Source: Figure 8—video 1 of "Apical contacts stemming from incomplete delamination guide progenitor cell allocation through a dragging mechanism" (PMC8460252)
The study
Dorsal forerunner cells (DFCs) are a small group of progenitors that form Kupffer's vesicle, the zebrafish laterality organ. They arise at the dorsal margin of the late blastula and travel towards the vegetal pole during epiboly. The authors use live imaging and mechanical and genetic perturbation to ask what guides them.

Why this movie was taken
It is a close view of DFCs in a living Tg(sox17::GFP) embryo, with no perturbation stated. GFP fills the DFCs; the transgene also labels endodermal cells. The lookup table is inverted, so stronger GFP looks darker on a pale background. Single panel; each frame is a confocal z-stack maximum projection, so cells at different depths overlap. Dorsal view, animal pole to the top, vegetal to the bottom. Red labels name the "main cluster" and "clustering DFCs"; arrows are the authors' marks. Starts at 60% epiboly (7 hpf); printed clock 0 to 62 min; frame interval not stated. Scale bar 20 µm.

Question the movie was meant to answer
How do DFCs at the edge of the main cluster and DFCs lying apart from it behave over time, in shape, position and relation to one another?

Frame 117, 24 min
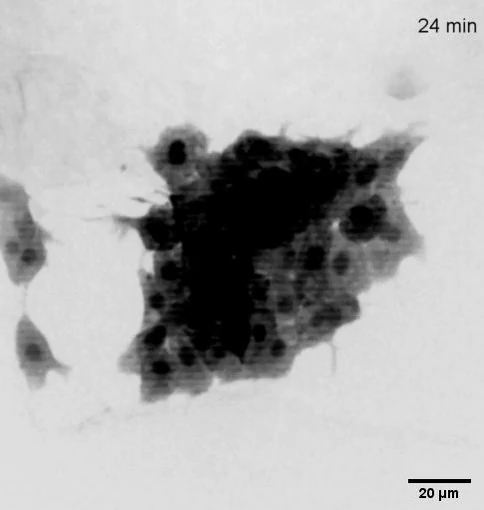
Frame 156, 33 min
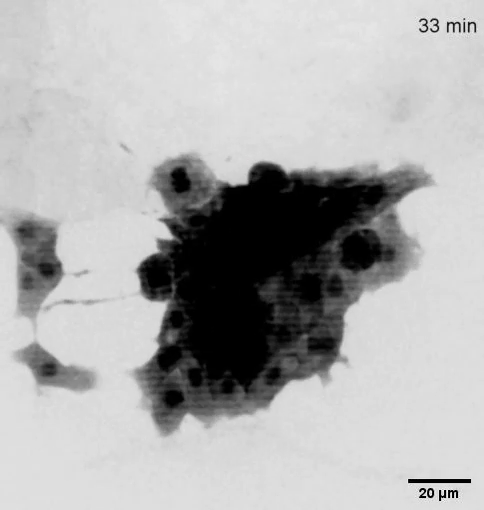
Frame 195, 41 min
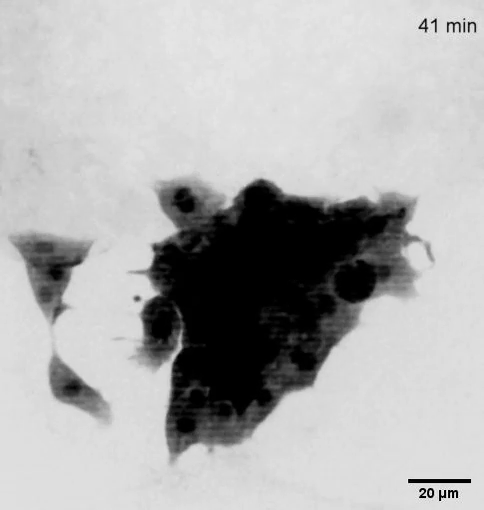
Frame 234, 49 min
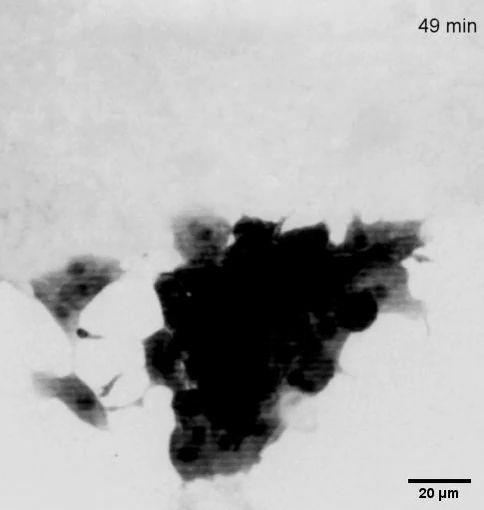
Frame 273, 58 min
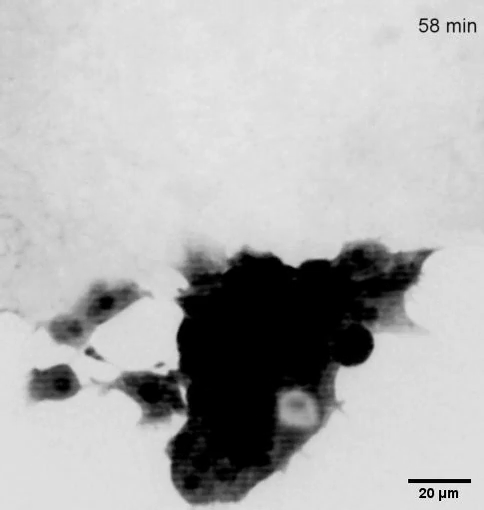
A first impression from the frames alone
A detached GFP-positive fragment appears to cross the gap toward the cluster faster than any cell, rounds up and disappears beside the flank DFC. After the first filament across the gap breaks up at about 28 min, a spike remains on the upper lateral DFC (30-33 min). At 35-37 min a rod lies free in the gap at the same level. It sits nearer the cluster at 39 min, is a compact dot beside the flank DFC at 40-41 min, and is gone by 42 min. If this is one object, it covers most of the gap in about 4-5 min, roughly 3-4 µm/min, while cells move 1-2 µm/min. Inference: an invisible tether is reeled in, or shed cytoplasm is recovered by the flank cell. If the spike belonged to the lateral cell, cytoplasm could pass between DFCs before they join. The notes describe only the remnant that stays on the lateral cell.

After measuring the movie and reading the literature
Cell retrieves a stranded piece of its feeler
In one zebrafish embryo, a progenitor cell reached across a gap with a thin protrusion whose far end stayed on the neighbour, then stretched, let go, balled up and travelled about 20 µm back to the edge of the cell that sent it; what pulled it is not seen.

Dorsal forerunner cells at the edge of the main cluster send long protrusions toward cells lying apart. The question was whether a green fragment in the gap at 35-41 min is one object, and whose it is.

The thread that would explain its motion was not found. A stack following the fragment shows nothing between it and the flank cell, although an artificial line of 2 grey levels is recovered. Attachment is therefore inference.

The fragment itself is real and is one object. The film has 99 distinct images about 38 s apart. The body is tracked in 12 in a row, frames 162-195, and gives one line on a kymograph. It moves 20 µm in 5.7 min, slowly at first, then at 3.9-4.9 µm/min. It lengthens to 9.7 µm with its cluster-facing end leading, its rear then lets go, and it shortens to about 3.5 µm. It is a bump on the flank cell at frame 198 and gone at 201. Whether membranes fuse cannot be seen.

Earlier frames change the reading. The 'spike on the lateral cell' is the far part of a filament that the flank cell sent out at frames 117-126. The filament's visible middle opens at 129-132 and its far piece joins the lateral edge by 138-141. So the object is most simply the sender's own material going home.

How general is it? The full sequence is one event, in one cell of one embryo. Three pieces can be traced to this cell's protrusions: two returned, and the tip of its second filament stayed on the lateral cell. Among eight isolated pieces starting more than 5 µm from any cell, four ended at a cell and four faded or were lost. Retrieval is thus not a rule.

The order of events, stretch, release, rounding, fits a pull from the flank side against a sticky far end, on a remnant too thin for a cytoplasmic dye; a nearby filament fades to 1.4-2.9 grey levels. A severed fragment recovered by another route remains possible. Transfer of lateral-cell cytoplasm is not needed, but both cells are green, so a little mixing cannot be excluded.

The paper measures these protrusions and, in the parts read, does not mention stranded or retrieved pieces. Moving bulges on thin protrusions are known in other embryos, and retraction after contact in these cells. Four other movies are too coarse to test it. Two-colour membrane labels would settle ownership.

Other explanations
1) Truly severed flank-cell fragment, drawn back along some other track and recovered: about 20%. For: no thread found. Against: sustained directed motion, and stretching before release, suggest a pull from the flank side.
2) Some lateral-cell cytoplasm passes to the flank cell (the reader's exciting version): about 10%. For: at frames 141-153 the piece is joined to the lateral cell and its summed contrast rises 2,278 -> 4,271 (windows include some cell edge). Against: the piece predates the contact, with similar contrast (frames 132-138). Brightness cannot name the owner: lateral cytoplasm median 114-134, dot up to 139, flank 190-200 and clipped.
3) Unlabelled carrier cell or different objects: about 4%. A single track rejects different objects; a carrier cannot be seen with this label.
4) Migrasome: about 1%; it begins as a protrusion segment 7-10 µm long.
5) Artefact: under 1%; the track uses distinct images, and the lateral edge stays within 4 px while the object moves about 58 px.

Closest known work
Nearest opened: PMC6997949, a review listing bulges that moved along thin actin protrusions in sea urchin gastrulae and mouse blastocysts. Same: material moving along thin protrusions in early embryos. Left as new: in a forerunner cell, a far piece first held on a neighbour, then released and returned; one event.
PMC4958335 (opened): forerunner cells' protrusions touch neighbouring mesoderm and retract; no detached piece in the passages read.
PMC9023195 (opened): migrasomes in zebrafish gastrulae and uptake by neighbours; different origin and form.
PMC8460252 (opened): source; protrusions, no retrieval.
PMC3102083 (abstract only): bridges in zebrafish gastrula. PMC7479939 (abstract only): airinemes pulled by macrophages.

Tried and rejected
Against my reading: (a) no tether down to about 2 grey levels (also 9, 32). (b) The second filament's tip stayed on the lateral cell, so retrieval is not the rule (2 of 3). (c) Census of isolated pieces tracked for at least 4 images: 18 tracks; 13 end next to a large GFP body, but 9 of those 13 also began next to one or within 2.3 µm. Of 8 tracks starting more than 5 µm from a body, only 4 end at one and 4 fade or are lost. That census does not establish the owner of each piece. (d) I withdraw the earlier claim that the second piece moved out and back while detached: its outward step (x 112.9 -> 99.7, frames 123-126) falls when it is still close to, or only just parting from, the branch. The a check position for frame 123 was a hand estimate that disagrees with a check and is not used. (e) Ownership by brightness fails through clipping and projection.
Rejected: rod, diamond and dot as separate objects. Caveat: a check windows include lateral-cell edge up to 165 and mis-picked 168; those values are not used for the release argument.

